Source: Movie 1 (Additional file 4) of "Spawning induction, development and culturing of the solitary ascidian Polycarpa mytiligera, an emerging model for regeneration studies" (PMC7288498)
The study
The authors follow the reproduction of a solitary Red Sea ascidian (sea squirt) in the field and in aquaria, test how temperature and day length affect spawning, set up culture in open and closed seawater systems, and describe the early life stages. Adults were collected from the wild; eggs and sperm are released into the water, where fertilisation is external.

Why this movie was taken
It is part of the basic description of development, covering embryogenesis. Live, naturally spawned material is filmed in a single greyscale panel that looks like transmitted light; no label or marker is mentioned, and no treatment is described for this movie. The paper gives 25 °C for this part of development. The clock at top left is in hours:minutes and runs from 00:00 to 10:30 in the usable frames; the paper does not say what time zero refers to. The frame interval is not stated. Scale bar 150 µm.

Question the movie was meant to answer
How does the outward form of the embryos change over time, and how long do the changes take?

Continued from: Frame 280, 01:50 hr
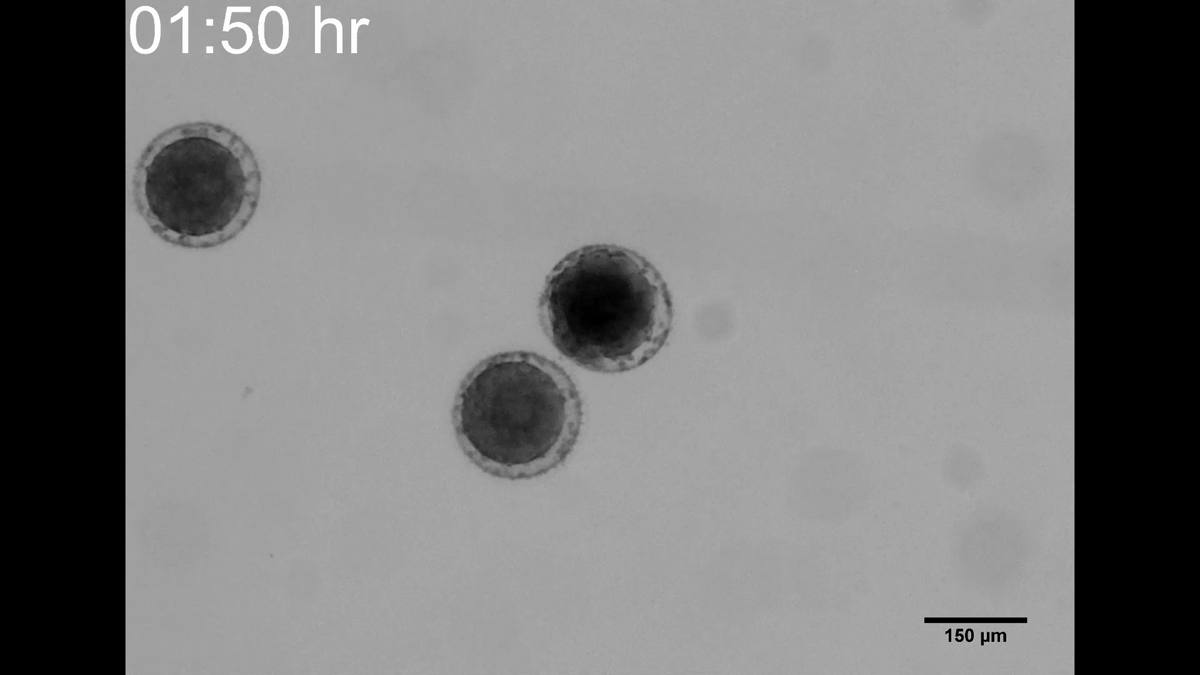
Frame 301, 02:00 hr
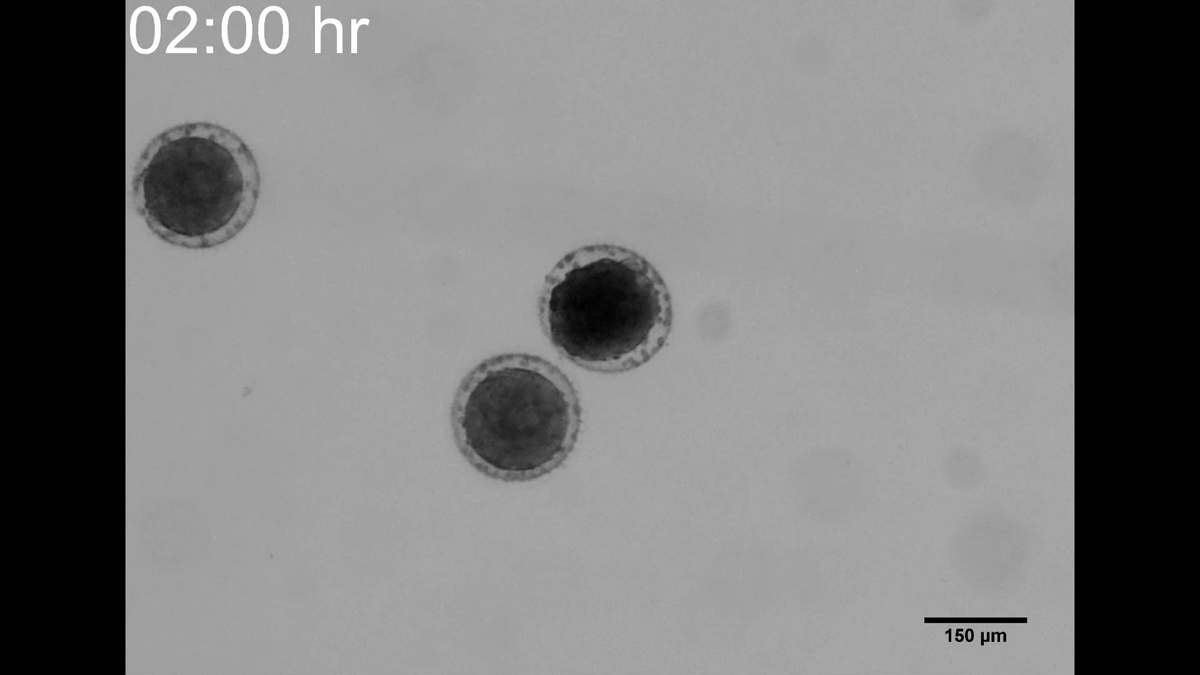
The embryo has become more compact and slightly oval, probably through a mix of cells tightening against one another and a roll inside the coat. The pale rim of 01:50 has gone, the darkness now reaches almost to the edge, and the embryo has drawn in from the coat, most clearly along one obliquely flattened side, where probable test cells lie in the widened perivitelline space. Because its cells neither grow nor leave, the smaller profile more likely means a changed shape or viewing angle than lost volume.

In other ascidians, embryos nearing gastrulation are somewhat flattened from animal to vegetal pole. A turn from face-on to edge-on would put more yolky cells in the light path and hide a thin margin. The flattened side could be the vegetal face, but no pit is visible, so gastrulation remains unproven. Fine bumps on the outline fit small blastomeres.

Both other eggs remain uncleaved, having only shifted slightly within their coats.

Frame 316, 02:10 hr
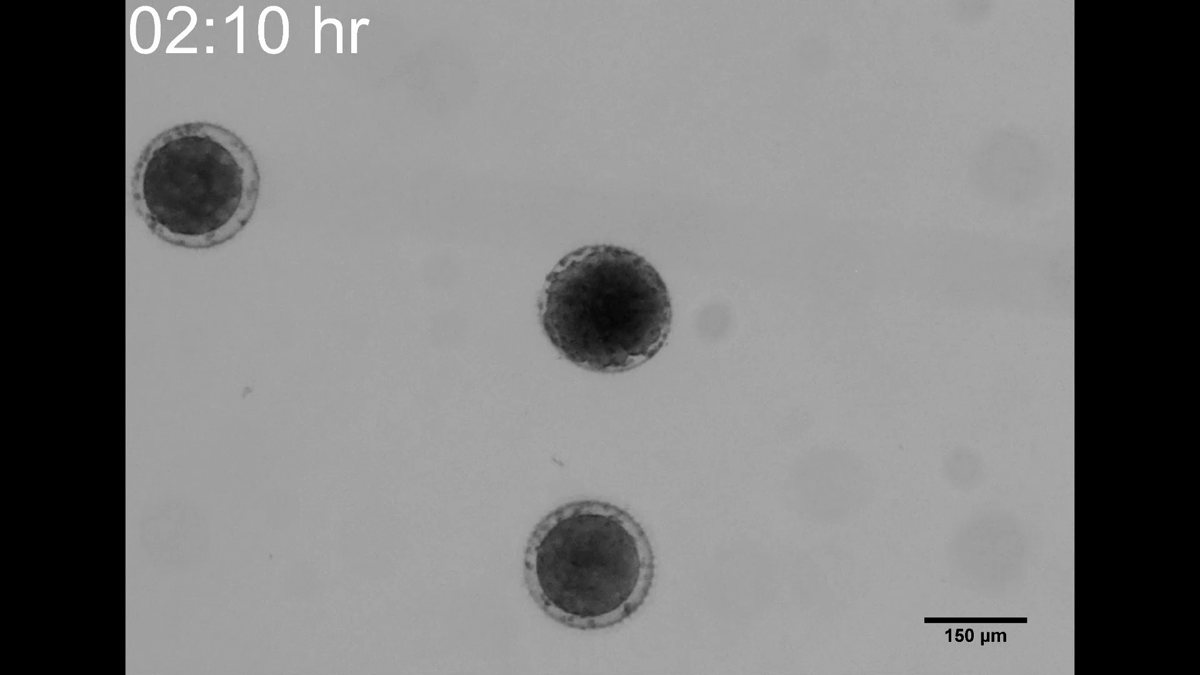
The embryo has probably rolled to show a broad face of a body that is no longer spherical. Its profile now nearly fills the coat, its darkness has drawn back to the centre, and a paler, granular margin has returned, much as at 01:50. A gain and loss of this size within ten minutes is too quick for growth, but fits a flattened embryo seen edge-on at 02:00 and nearly face-on now, with thinner cell layers at its rim. This makes real tightening a weaker explanation for the compact form at 02:00. Blastomeres rounding up and spreading for another division could still contribute.

A small, ragged indentation breaks the margin on one side, leaving a pocket of perivitelline space. It could lie between bulging cells, and it does not identify a blastopore. Flattening would suit an embryo approaching gastrulation, but no inward movement is visible.

The nearby uncleaved egg has drifted off, and both such eggs remain single cells.

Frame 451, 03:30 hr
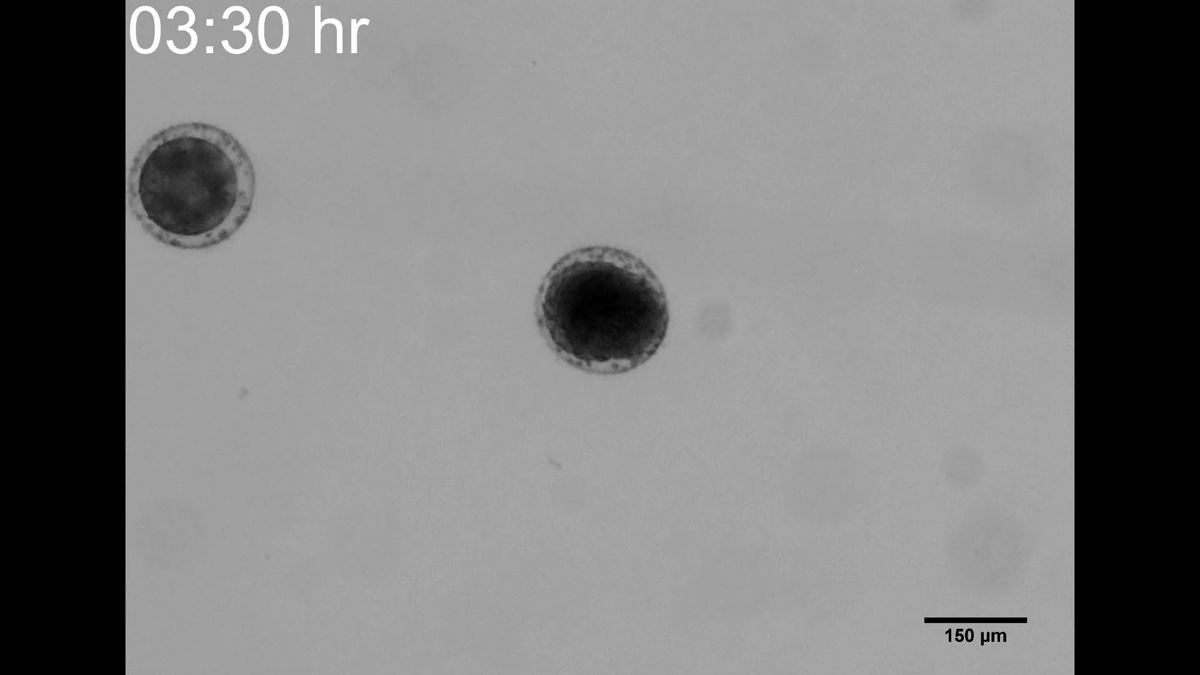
The embryo has probably gastrulated over this interval, with its cells moving inward and the body becoming narrower and thicker. Until about 02:40 it stayed broad, nearly filling its coat, with fine cell boundaries crossing its face, so a flattened body rather than one passing view is likely. From 02:40 darkness gathered on one side, and by 03:10 the embryo was a denser ball with an outline about a sixth smaller, surrounded by perivitelline space. It is now a dark oval about 1.3 times as long as wide, reaching the coat mainly at one end. In other ascidians, endoderm cells shorten and sink inward, then the outer cells spread over them, stacking yolky layers in the light path.

In *Ascidiella* at 20 °C, gastrulation begins about 2.8 hours after the four-cell stage and an oval neurula follows at about 4.7 hours (PMC8718802). Warmer water should bring both forward, so inward movement may have begun before the narrowing showed, and the oval may already mark early neurulation. Unlike the brief compact view at 02:00, this form has lasted at least 20 minutes, which favours real remodelling. No blastopore, neural plate or groove is recognisable, however, and a roll to edge-on could contribute.

One uncleaved egg has drifted out of view, so its fate can no longer be followed; the other remains a single cell with increasingly mottled cytoplasm.

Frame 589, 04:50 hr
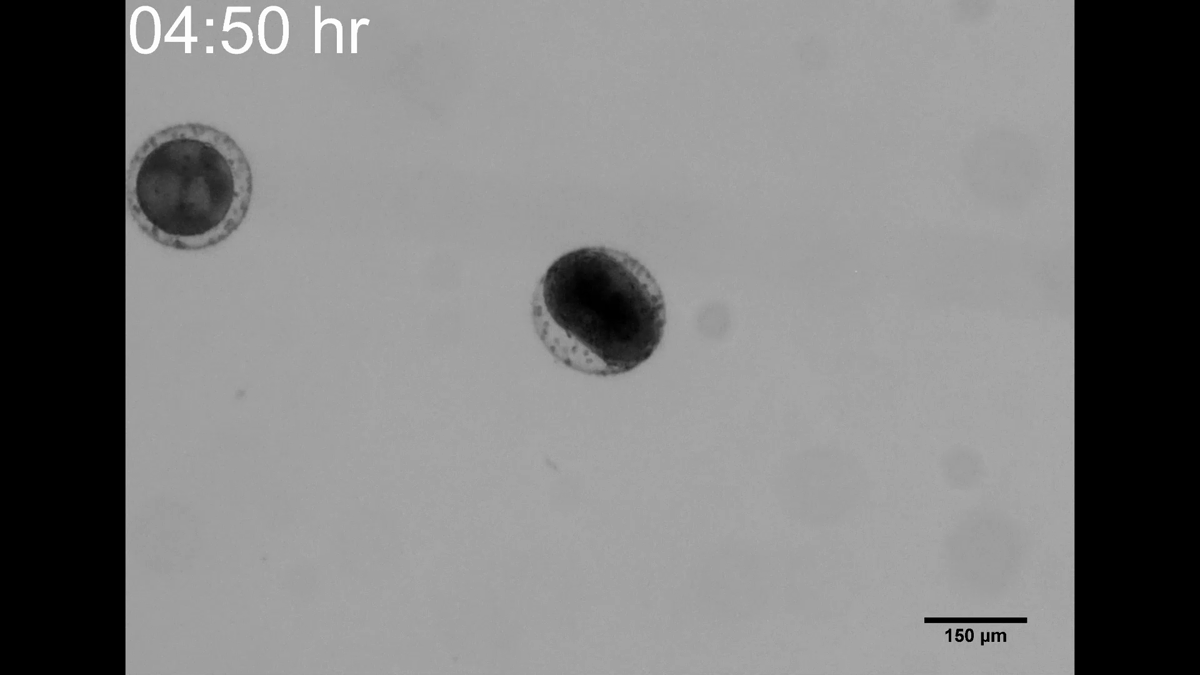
The embryo is elongating, probably passing through neurulation toward an early tailbud. The broad oval of 03:30 becomes narrower and longer, its length rising from about 1.3 to 1.5 times its width with small reversals as it rolls, and the long form persists through later turns inside the coat, which supports the early elongation I suggested then. As the body narrows, perivitelline space opens along its flanks while its ends stay close to the coat. In other ascidians, the neural plate rolls into a tube at this stage as notochord cells begin to intercalate toward the midline, lengthening the body without growth.

The outline has also smoothed, as expected if many small epidermal cells now cover the surface. At 04:30 a notch and paler streak marked one end, possibly a closing neural groove, but a roll soon hid them. By 04:50 one flank is slightly concave, perhaps the first ventral bending of the trunk–tail axis; no separate tail is visible.

The remaining uncleaved egg has paler patches in its cytoplasm but no furrow, so it is still probably unfertilised or arrested.

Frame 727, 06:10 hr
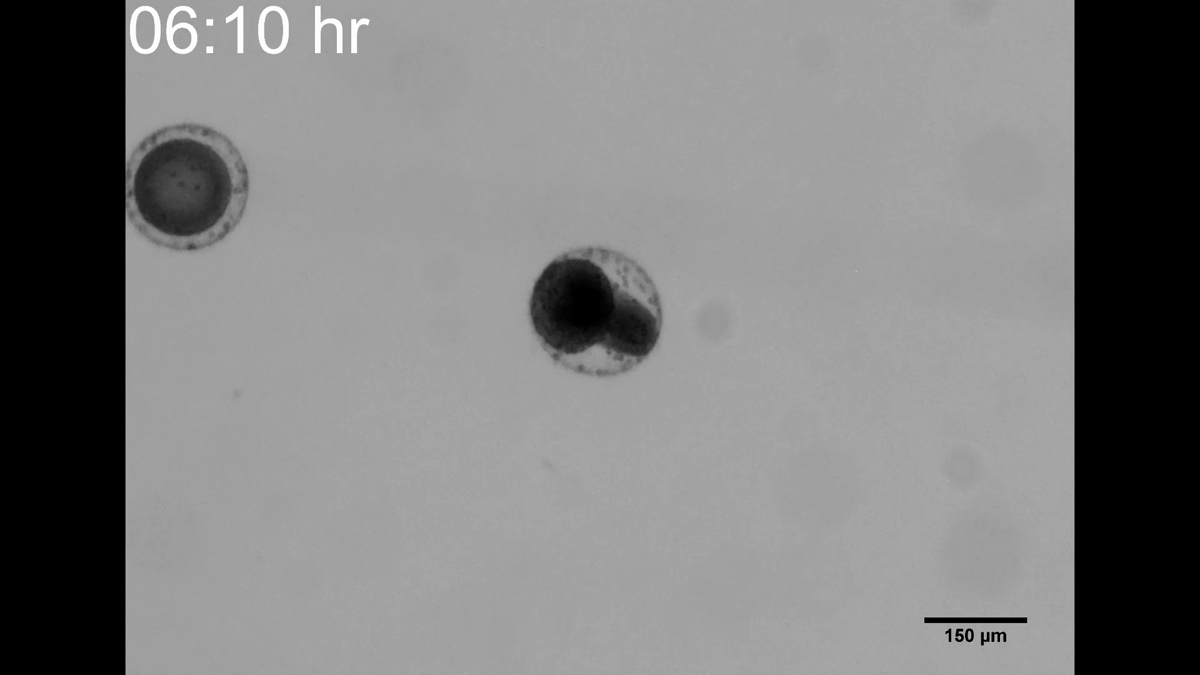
The embryo has become a tailbud, bending sharply and separating into a broad trunk and a narrower tail. The shallow concavity of 04:50 gives way by 05:30–05:40 to a deep bend, which supports my suggestion of early trunk–tail bending. By 05:50 two lobes are distinct, and at 06:10 a round, very dark trunk joins a slimmer, paler tail. The tail is probably paler because it is thinner and holds less yolk, most of which lies in trunk endoderm in other ascidians.

In those species, notochord cells intercalate into a single file to lengthen the tail, and in *Ciona* actomyosin concentrated on the ventral side of the notochord supplies force for the bend (PMC10054466); no such cells are resolved here. The coat also limits straightening. The concave side switches between time points, most simply because the embryo rolls; active flexing is less likely this early. The tail's short look at 06:10 is probably foreshortening.

The remaining egg's pale patches have merged into one central zone with dark specks, but it has not cleaved.

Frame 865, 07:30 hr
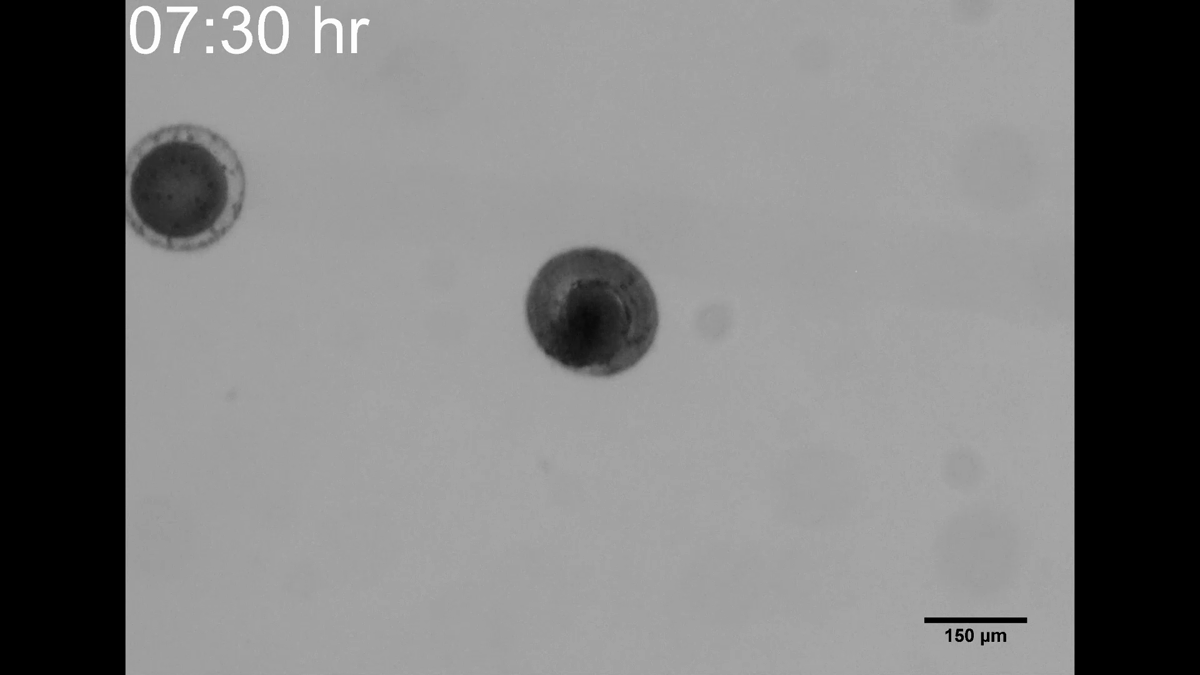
The tailbud's tail is lengthening quickly and, with no room to straighten, curling around the trunk inside the coat. At 06:20 it is already a stout lobe folded back beside the trunk, which supports foreshortening as the reason it looked short at 06:10. By 07:00–07:10 it is a curved band separated from the trunk by a narrow bright cleft, and by 07:30 a paler arc sweeps around much of the coat's inner edge.

The coat has not enlarged, so the embryo is probably being reshaped rather than growing much. In other ascidians, notochord cells finish intercalating into a single file, then elongate individually, stretching the tail and thinning its tissues. That would explain its paleness, while the dark trunk probably keeps most of the yolk. Granules, probably test cells, now line the cleft as free perivitelline space disappears.

The embryo's orientation also changes, but ten-minute sampling cannot separate rolling from muscle twitches. The other egg remains uncleaved, its pale centre now less distinct.

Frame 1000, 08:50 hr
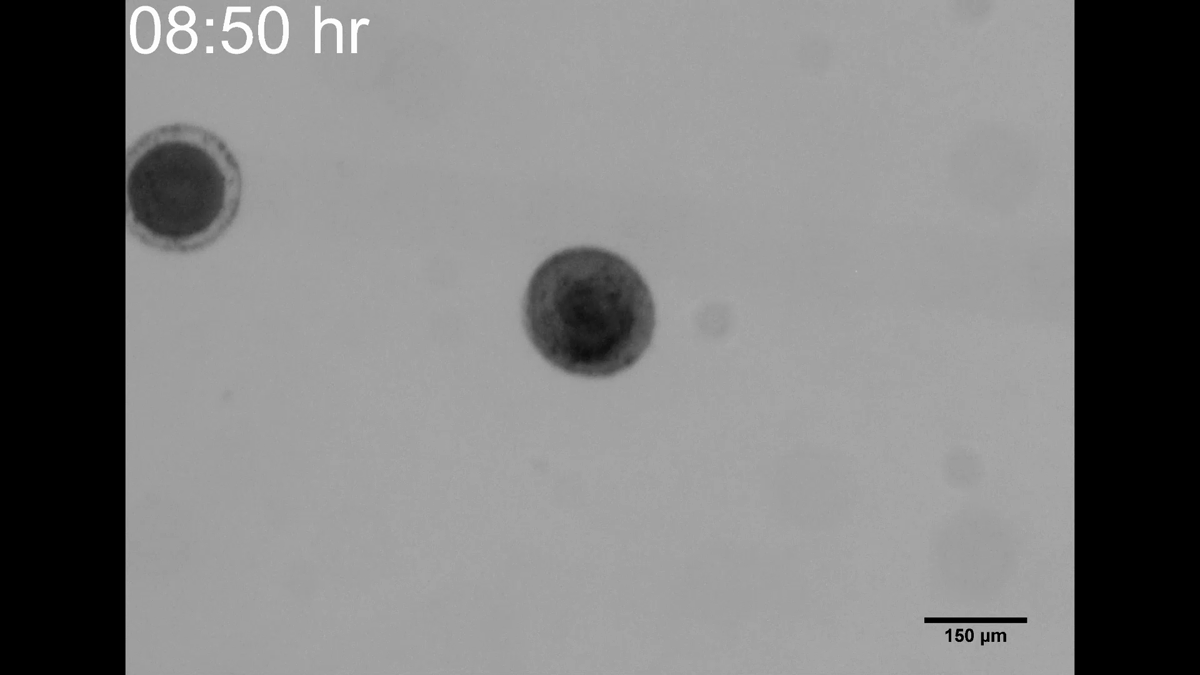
The tailbud is probably maturing into a late-tailbud larva, its tail now wound around the trunk. The single arc of 07:30 becomes a broad, pale band that surrounds the dark trunk on most sides at 07:50 and 08:10, and nearly all round by 08:50. Further tail lengthening would do this, but so would a view with the trunk lying over the tail's coil, so the added length cannot be measured. In other ascidians, elongating notochord cells open fluid-filled lumens at this stage, stiffening the tail, while muscle and sensory organs differentiate; none is resolved here.

At 08:20 the body briefly draws in from the coat, widely on one side and more narrowly opposite, then fills it again by 08:30. This reversible change indicates turning or bending within the coat, possibly early muscle twitches, rather than shrinkage. The coat remains closed and no hatching has begun. The other egg is still a single cell, its pale centre nearly gone.

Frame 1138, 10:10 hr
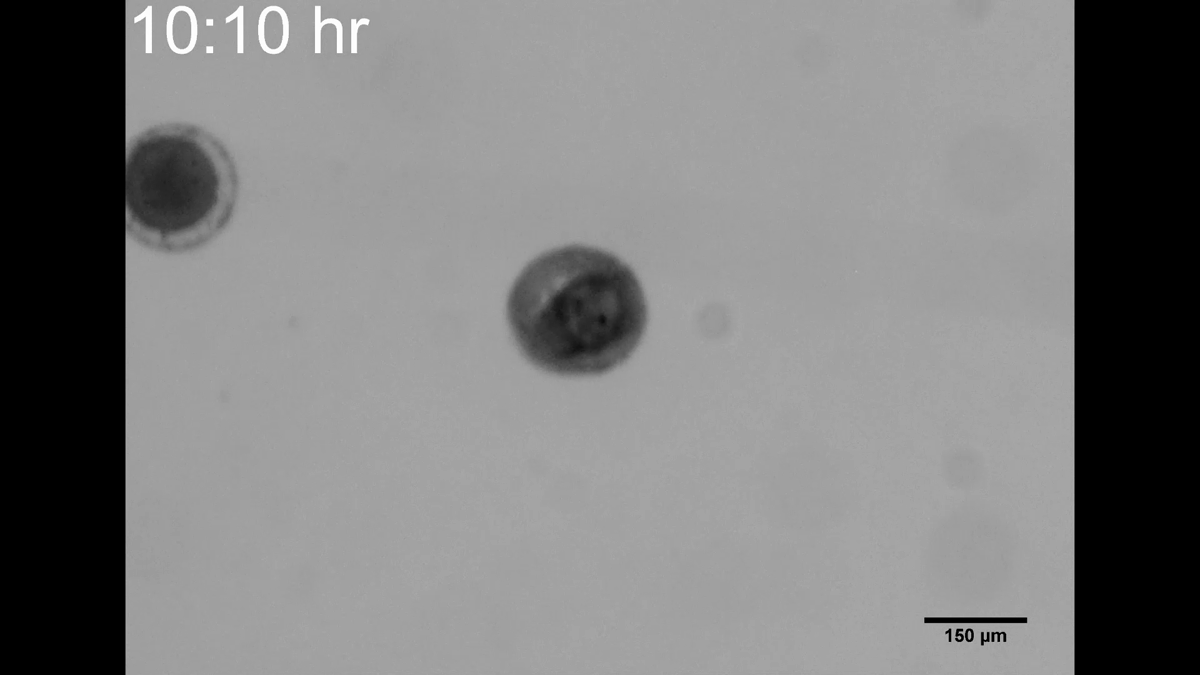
The late-tailbud larva is very probably differentiating its brain's sensory vesicle while still coiled in its coat. From 09:00 the dark trunk has a crisper edge against the paler tail, and one compact, very dark spot appears within it beside a rounded, paler area. Spot and pale area stay together at every time point, the pale area showing more clearly by 10:00. When the trunk takes a different pose at 10:10, through rolling or muscle-driven flexing, the spot still lies beside it. That favours pigment inside the trunk over a yolk clump or an overlying test cell. The paper's film of hatched larvae shows one such spot in the trunk. In other ascidians, pigment cells make melanin in this fluid-filled vesicle, forming a gravity-sensing otolith and often a light-sensing ocellus.

The coat is about 2% wider on average at 10:10 than at 10:00, and its long axis points another way, while the other egg's coat has not changed. A turn of an already oval coat explains the new axis; softening or pressure from the tail could add the slight widening, but a softer focus could too. The coat remains closed. The other egg is still uncleaved and has only drifted.

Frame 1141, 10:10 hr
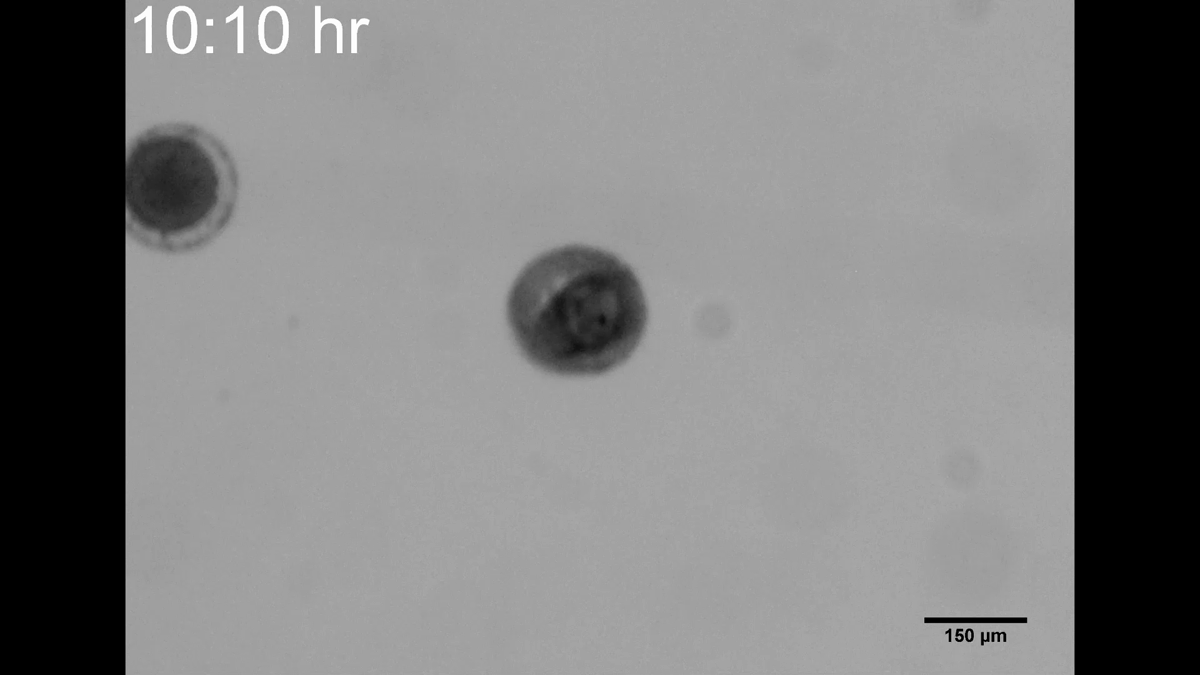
The larva shows no change: its coiled tail, the pose of its dark trunk and the closed coat are the same, and the clock still reads 10:10. This is most likely one recorded moment held on screen, so the stillness does not mean that muscle activity has stopped or that hatching is stalled.

Only one spot in the trunk is compact and sharply dark; the fainter, diffuse patches around the paler area could be yolk or tissue folds. One pigmented sense organ is plausible, since larvae of some colonial species in this family (Styelidae) carry a single organ, the photolith, thought to sense both gravity and light (PMC10973136). Whether this species' spot does either cannot be told from its form.

The other egg remains a single cell, with no additional time to divide.

